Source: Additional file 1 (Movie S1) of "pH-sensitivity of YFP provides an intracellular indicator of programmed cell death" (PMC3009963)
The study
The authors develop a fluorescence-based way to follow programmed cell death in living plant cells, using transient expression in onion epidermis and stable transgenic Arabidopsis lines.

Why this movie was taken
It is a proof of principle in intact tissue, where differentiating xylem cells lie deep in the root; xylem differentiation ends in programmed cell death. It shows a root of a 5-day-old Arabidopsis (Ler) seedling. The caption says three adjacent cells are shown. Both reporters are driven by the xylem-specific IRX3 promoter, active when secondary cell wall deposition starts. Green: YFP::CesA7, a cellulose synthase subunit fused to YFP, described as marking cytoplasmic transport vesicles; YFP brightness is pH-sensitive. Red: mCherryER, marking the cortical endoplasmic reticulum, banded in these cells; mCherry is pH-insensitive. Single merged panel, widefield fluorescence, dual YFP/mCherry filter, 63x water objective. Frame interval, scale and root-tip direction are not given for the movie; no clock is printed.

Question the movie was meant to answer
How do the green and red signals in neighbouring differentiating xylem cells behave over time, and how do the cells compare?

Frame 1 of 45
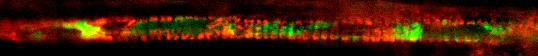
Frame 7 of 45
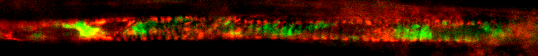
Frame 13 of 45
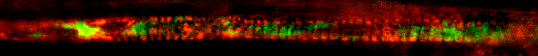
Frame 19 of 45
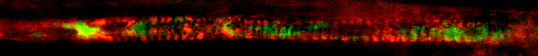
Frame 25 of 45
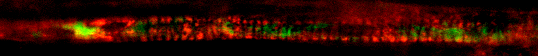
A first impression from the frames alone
Each moving region makes one apparently irreversible transition in which a smooth or dark lumen is filled by cytoplasm, possibly the vacuole shrinking or collapsing cell by cell. Seen: the smooth weak-YFP zone is replaced by mottled mCherryER material over about frames 2-7. The smooth zone ahead of the far cell's pool is invaded over about frames 7-13. The dark spaces on both sides of the enlarged patch fill over about frames 24-29. None of the spaces visibly reopens, and each region is then nearly still. The notes called these bursts streaming, but streaming would normally continue or reverse. Inference: the shared form suggests a one-way loss of vacuolar volume, or gentle tonoplast failure without dispersal. The two regions that changed early lose YFP earlier than the one that changed late. Against a strict link, the middle stretch shows no such event yet fades in step with the others, unless its event came before filming or it belongs to a neighbouring cell.

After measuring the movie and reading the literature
Dying xylem cells each rearrange abruptly once
In one movie of a living root, three of three moving stretches of maturing water-conducting cells abruptly rearrange their contents and do not go back, but each does so in a different way and the cause was not tested.

Untested first: no vacuole marker, pH ratio, actin inhibitor or unilluminated control exists, there is one movie, and the lumen-loss test did not support the reader.

Xylem cells finish their lives by dying. The reader saw three places where an open space fills once and stays filled, and suggested vacuoles shrinking cell by cell.

Abrupt rearrangement without return is seen in 3 of 3 moving regions. The field hardly drifts. In the second cell an ER front moves left and stops, with half-filling at frame 3.9; it was already moving when filming began, and smaller bursts recur at steps 18 and 24. In the far cell a green front is fixed for six frames, moves about 40 px by frame 13 and stops. The patch cell is still for about twenty frames, changes over frames 23-31 and is quiet again.

A shared form is seen in 0 of 3. The second cell shows an ER-free green zone retracting and brightening at one end. The far cell shows relocation, with the old site darkening. The patch cell closes its dark spaces while its outline narrows, perhaps retraction from the wall, though its width was already drifting and its texture falls slightly. The dark fraction falls only transiently in the second cell, not in the far cell, and is confounded in the patch cell.

Rupture is not the best fit but stays open. In 2 of 3 regions green shows no step at the event. In the patch cell it falls 16% over frames 23-27 and then levels. Most loss comes later: half by frames 22-23 in the early regions and 33 in the patch cell, an order that survives brightness matching. The lags of about 19, 14 and 6 frames are unequal, and the second and far cells fade together, so the event does not visibly set the fade. The middle stretch probably belongs to the second cell (inferred).

The paper describes only YFP loss. Its Figure 4B shows before and after states without comment. The nearest paper, on root protoxylem, reports vacuole enlargement then rupture, and CESA6 in xylem vacuoles, which makes a vacuolar identity for the smooth zone plausible. What is left as new is the frame-by-frame account in three regions.

My reading, 60%: bulk rearrangement of cell contents before most YFP loss, different in each region. Streaming that stopped, a leak and light damage remain. It is a modest lead: image tonoplast and cell-outline markers together at low light.

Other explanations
1. Streaming or organelle repositioning that stopped (about 20%). For: bulk transport of green and space opening behind the far pool; later bursts in cell 2. Against: no reversal in 3 of 3; far front covers about 40 px in 6-7 frames, roughly 3 µm in 80 s by Figure 4B scale and times (inferred), slow for streaming. No inhibitor test.
2. Tonoplast rupture or leak (about 15%). For: a 16% green fall during the patch-cell event; later YFP loss in all three; motion mostly stops, as in lace plant after rupture. Against: no mixing seen and no YFP step in 2 of 3.
3. Light or mounting damage (not separable, may underlie any of these). For: mCherry falls to 0.35-0.71 of its start, three regions fade in lockstep, no unilluminated control. Against: the patch cell fades later at matched brightness.
4. Focus or drift artefact (under 5% for events 1 and 2, about 10% for the narrowing). Drift is at most 0.6 px and neighbours stay put, but the patch cell loses some fine texture at its event.
5. The event sets the time of YFP loss. For: the two early events precede early loss, the late event late loss. Against: lags to half-loss are about 19, 14 and 6 frames, and cell 2 and far fade together. The middle stretch may not be an exception, since Figure 4B Cell 1 appears to span cell 2 plus the middle (inferred from scale). n = 3, unproven.

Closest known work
Nearest, PMC5665488 (opened in part): Arabidopsis root protoxylem. Vacuoles fuse and enlarge until one fills the cell, then the tonoplast breaks; YFP-CESA6 is seen in xylem vacuoles. Same cell type and a related CESA reporter. Different: staged images; swelling and rupture, not retraction or narrowing followed in time.
PMC7615778 (opened in part): root cap time-lapse; acidification precedes vacuole collapse, which is late and variable and shows as uniform marker spread. Different cell type; no such spread seen here.
PMC3466136 (opened in part): lace plant; vacuole swells, ruptures, organelle motion stops, plasma membrane collapses about 20 min later. Similar arrest, different tissue.
PMC5357506 and PMC3017784 (opened in part): Zinnia tracheary elements; large vacuole, tonoplast rupture, autolysis.
Not opened: Kuriyama 1999, Obara 2001, and Wightman 2008, the source of the line, which may describe organelle motion in these cells.
Left as new: a frame-by-frame account, in three cells or stretches of intact root, of abrupt non-reversing rearrangement before most of the YFP loss.

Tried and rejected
Drift and frame-wide jumps as causes: rejected. Display threshold as cause of the early/late YFP order: rejected by brightness-matched pixels. Net lumen loss in every cell: not supported. A fixed lag from event to fade: not supported, about 19, 14 and 6 frames to half-loss; the patch cell does not pass a decay of 0.08 per frame in the main estimate. 'No YFP drop at the event' for all three: withdrawn, it holds in 2 of 3. Defocus as sole cause of the patch-cell narrowing: judged unlikely because the outline narrows, but not excluded. One script run returned no output and was repeated.

